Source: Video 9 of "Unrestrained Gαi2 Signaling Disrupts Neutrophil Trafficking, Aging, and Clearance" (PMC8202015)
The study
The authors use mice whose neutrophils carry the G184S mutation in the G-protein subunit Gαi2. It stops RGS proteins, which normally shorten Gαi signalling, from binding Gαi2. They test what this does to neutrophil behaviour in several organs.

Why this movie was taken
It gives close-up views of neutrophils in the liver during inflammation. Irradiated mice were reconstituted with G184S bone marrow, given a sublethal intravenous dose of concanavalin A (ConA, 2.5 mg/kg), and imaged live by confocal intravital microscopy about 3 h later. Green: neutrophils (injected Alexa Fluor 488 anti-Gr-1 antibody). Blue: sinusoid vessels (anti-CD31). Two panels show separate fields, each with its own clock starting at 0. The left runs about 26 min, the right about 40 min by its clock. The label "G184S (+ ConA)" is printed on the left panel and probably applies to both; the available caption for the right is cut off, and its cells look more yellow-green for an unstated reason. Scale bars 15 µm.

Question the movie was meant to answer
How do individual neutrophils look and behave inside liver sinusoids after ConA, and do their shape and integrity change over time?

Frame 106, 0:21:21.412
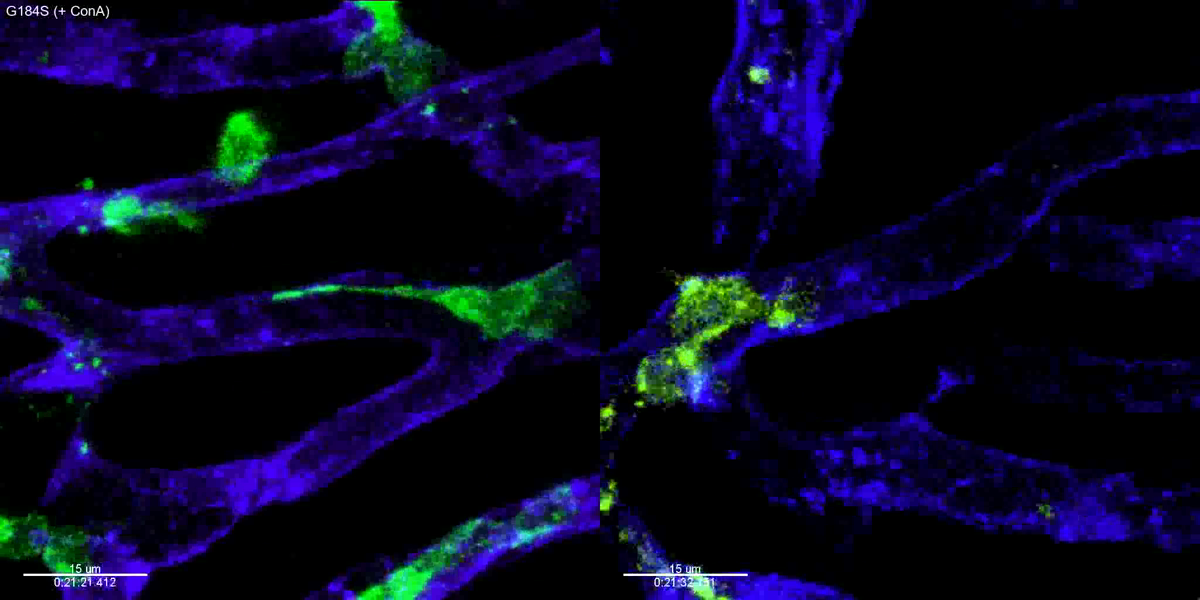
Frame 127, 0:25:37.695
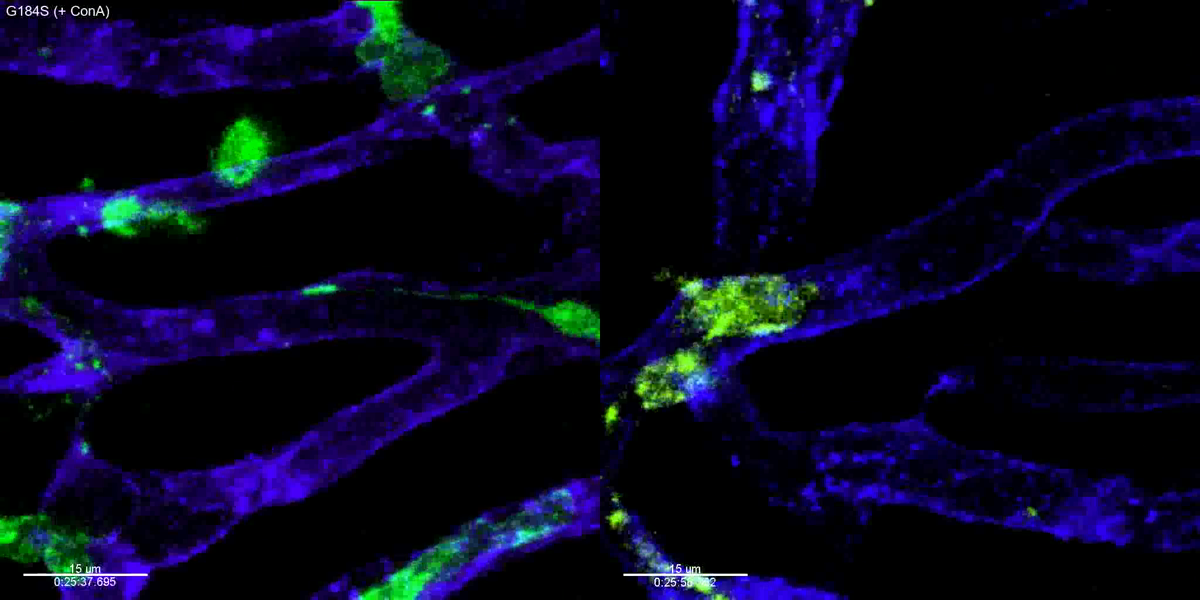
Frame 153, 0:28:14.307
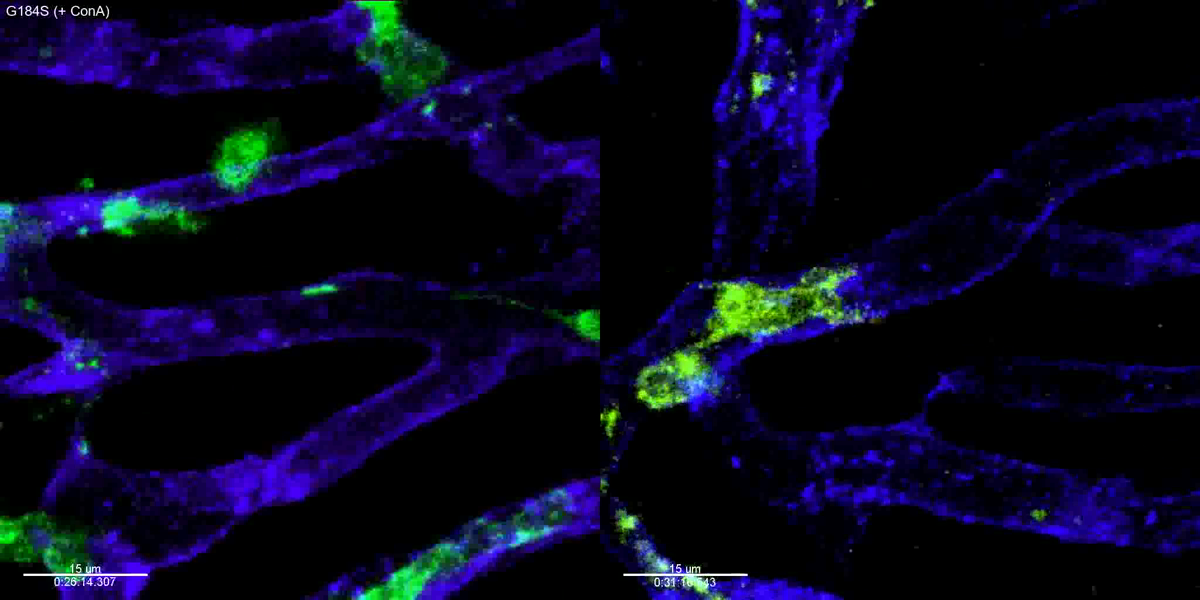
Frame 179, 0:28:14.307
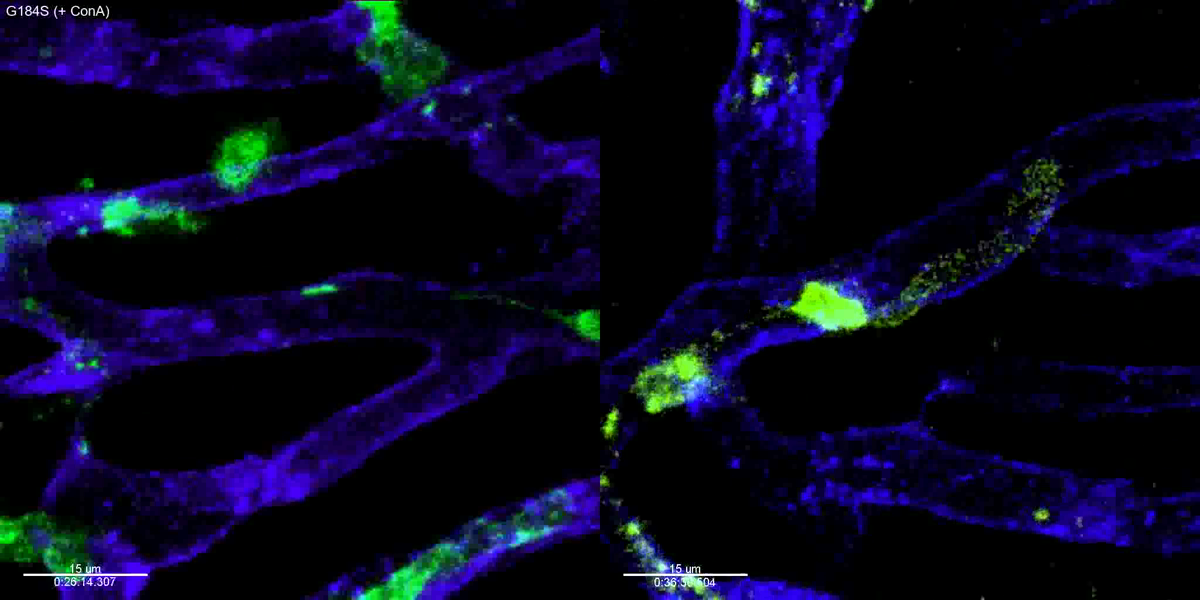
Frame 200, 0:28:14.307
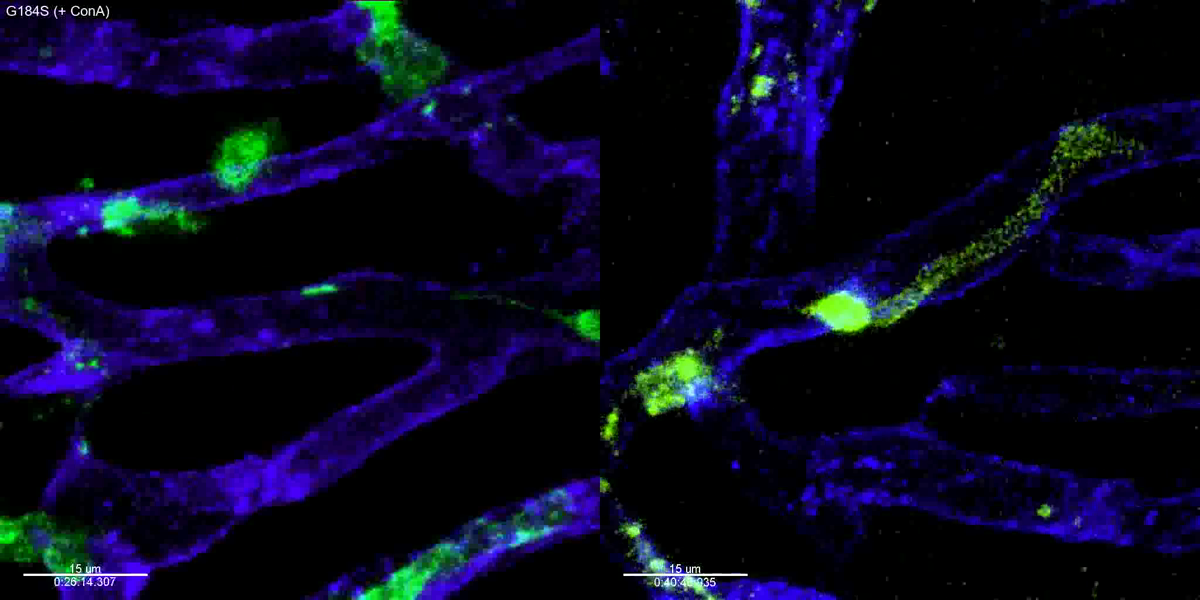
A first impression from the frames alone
Neutrophil splits into a compact Gr-1-bright rear and a long, sparsely labelled process reaching about 45 µm. Seen: after about 26 min of extending and recoiling in place, the cell forks, draws up its rear, and over a few minutes collapses into a dense, bright mass while one arm grows along the wall and around the bend. The front later crosses the lumen, spreads and turns along the vessel, and the strand stays joined to the body. Established: migrating neutrophils can gather surface proteins in the uropod, and NETs are defined by extracellular chromatin, which Gr-1 does not mark. Inference: a spreading, turning tip moving at about 5 µm/min favours a living leading edge with an extreme uropod. NET or cytoplasm extrusion, or a membrane strand drawn out by flow, remain possible. The sharp switch from oscillation to collapse and extension is not explained by the background.

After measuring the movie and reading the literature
Captioned NETosis event resembles an extremely stretched crawling neutrophil
In one inflamed mouse liver movie, one neutrophil draws its bright rear into a small ball while a dim arm about 43 µm long grows along the vessel at about 5 µm/min; the authors call this NETosis (release of DNA traps), but the movie has no DNA stain and the shape fits a crawling cell at least as well.

What cannot be tested comes first. The movie carries no DNA, cytoplasm or actin label, and in its last ten minutes the cell body never follows its front. So neither "crawling" nor "NETosis" can be proved from it. This is one event in one cell; none of four other movies opened shows the full sequence in sampled frames.

The event itself is real. For half an hour the neutrophil extends and recoils at a junction (tip 8-23 µm along the path). At about 31 min on its own clock, not 26, the lower arm of its forked front begins to grow while the upper arm and rear are drawn in. The arm reaches 43 µm at 5.4 µm/min; the bright body shrinks from about 80 to 31-44 µm2. The arm crosses the lumen, spreads to about 5 µm, turns with the vessel, and its stem thickens. The tip is flat for the last minute and a half. Drift, repeated frames and the yellow tint do not explain this; some of the brightening is display scaling, since the neighbour brightens 16%.

The authors caption this panel "undergoing netosis". The main text says "apparent" traps, and ex vivo assays found no genotype difference. No DNA stain appears in the liver figures. Others identify liver traps by DNA, histone and elastase together.

I favour a living, polarised cell, about 55%. The one crawling neutrophil in the left panel has a similar, milder pattern, and migrating WT cells in Supp. Fig 6C have a Gr-1-bright rear and a dim front. Against it, the three G184S examples in that figure lack this pattern, the body stalls, and total projected area rises 1.6-1.7 fold, which stretching might or might not supply. NETosis, alone or with crawling, stays at about 20%.

A two-cell rival was worth testing: the arm is as large as a whole neutrophil. But the pre-event area is that of one cell, and the arm grows out of that cell, so I put it at 8%.

Capillary-shaped crawling by Gr-1-labelled neutrophils is published (PMC4192594). What remains is one extreme example, and a caution about a captioned one. Why the cell switches, and whether the mutation matters, is untested. A DNA dye, a cytoplasmic reporter and ten more minutes of imaging would decide.

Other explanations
1. NETosis as captioned, about 20%, alone or combined with crawling. FOR: ConA can trigger NETs (paper); linear anchored NETs reported in cecum (PMC4221155); body rounds and becomes intensely bright; total area rises. AGAINST: Gr-1 is a surface label; no DNA, histone or elastase stain in the liver imaging; a spreading, turning, thickening front grown from a cell arm is unexpected for passive DNA. Ex vivo assays showed no WT/G184S difference, which tests propensity, not this cell.
2. Two cells, a Gr-1-dim one leaving a bright one, about 8%. FOR: process area 151 µm2 equals a whole left-panel cell (126-144 µm2); total area rises 1.6-1.7 fold. AGAINST: close-ups show one forked cell whose lower arm extends; total area before, 121-130 µm2, is that of one left-panel cell; never separates.
3. Membrane or cytoplasm drawn by flow, about 10%. FOR: follows the vessel, stays joined. AGAINST: steady minutes-long speed, width of about 3 µm, thickening, broad tip. Flow direction unknown.
4. Dying cell, about 5%. FOR: compact saturated body. AGAINST: coherent directed tip.
5. Imaging artefact, under 2%.

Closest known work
Nearest: PMC8202015 (source, opened): the same event, captioned NETosis; WT Gr-1-rich uropods in muscle. New here: measurements of the event and the doubt over its label.
Nearest outside: PMC4192594 (opened): Gr-1-labelled neutrophils elongated "like sausages" crawling in capillaries under 10 µm. Same: label, vessel-shaped elongation, crawling. Differs: skin infection; passages read describe no compact bright rear with a long dim front.
PMC10431918 (opened): stretched tails when neutrophils leave vessels; differs, there the tail elongates.
PMC10897202 (opened): polarised neutrophils in liver sinusoids shed vesicles; NETs identified by DNA, elastase, histone.
PMC4389265 (opened): liver NETs identified by all three components; Ly6G+ cells did not take up Sytox.
PMC4221155 (opened): linear anchored NETs in cecum; in liver, spot-like or cell-free.
PMC13419584 (opened preprint): motile elongated anuclear cytoplasts in lung capillaries.
PMC5585239 (abstract only): Kupffer cells tear fragments off antibody-coated iNKT cells; bears on fragments, not on this arm.
What is left as new: one extreme example, 43 µm dim front with a stalled bright body.

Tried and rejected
Second dye behind the yellow tint: no sign of one, constant red/green. Drift or repeated frames as cause: rejected. Brightening as pure biology: narrowed, the neighbour brightens 16% too. Two overlapping cells: tested by pre-event area and close-ups, made less likely. Mass transfer from body to process: not testable, body saturates. Puncta flow in the process: correlation only 0.07-0.27. Hollow-tube cross-section: inconclusive. Front-of-mass values of 59-61 µm at two late frames are the bright fan crossing threshold; the 53 µm reading at frame 161 is an isolated speck. Videos 4 and 5 show no comparable process in sampled frames.

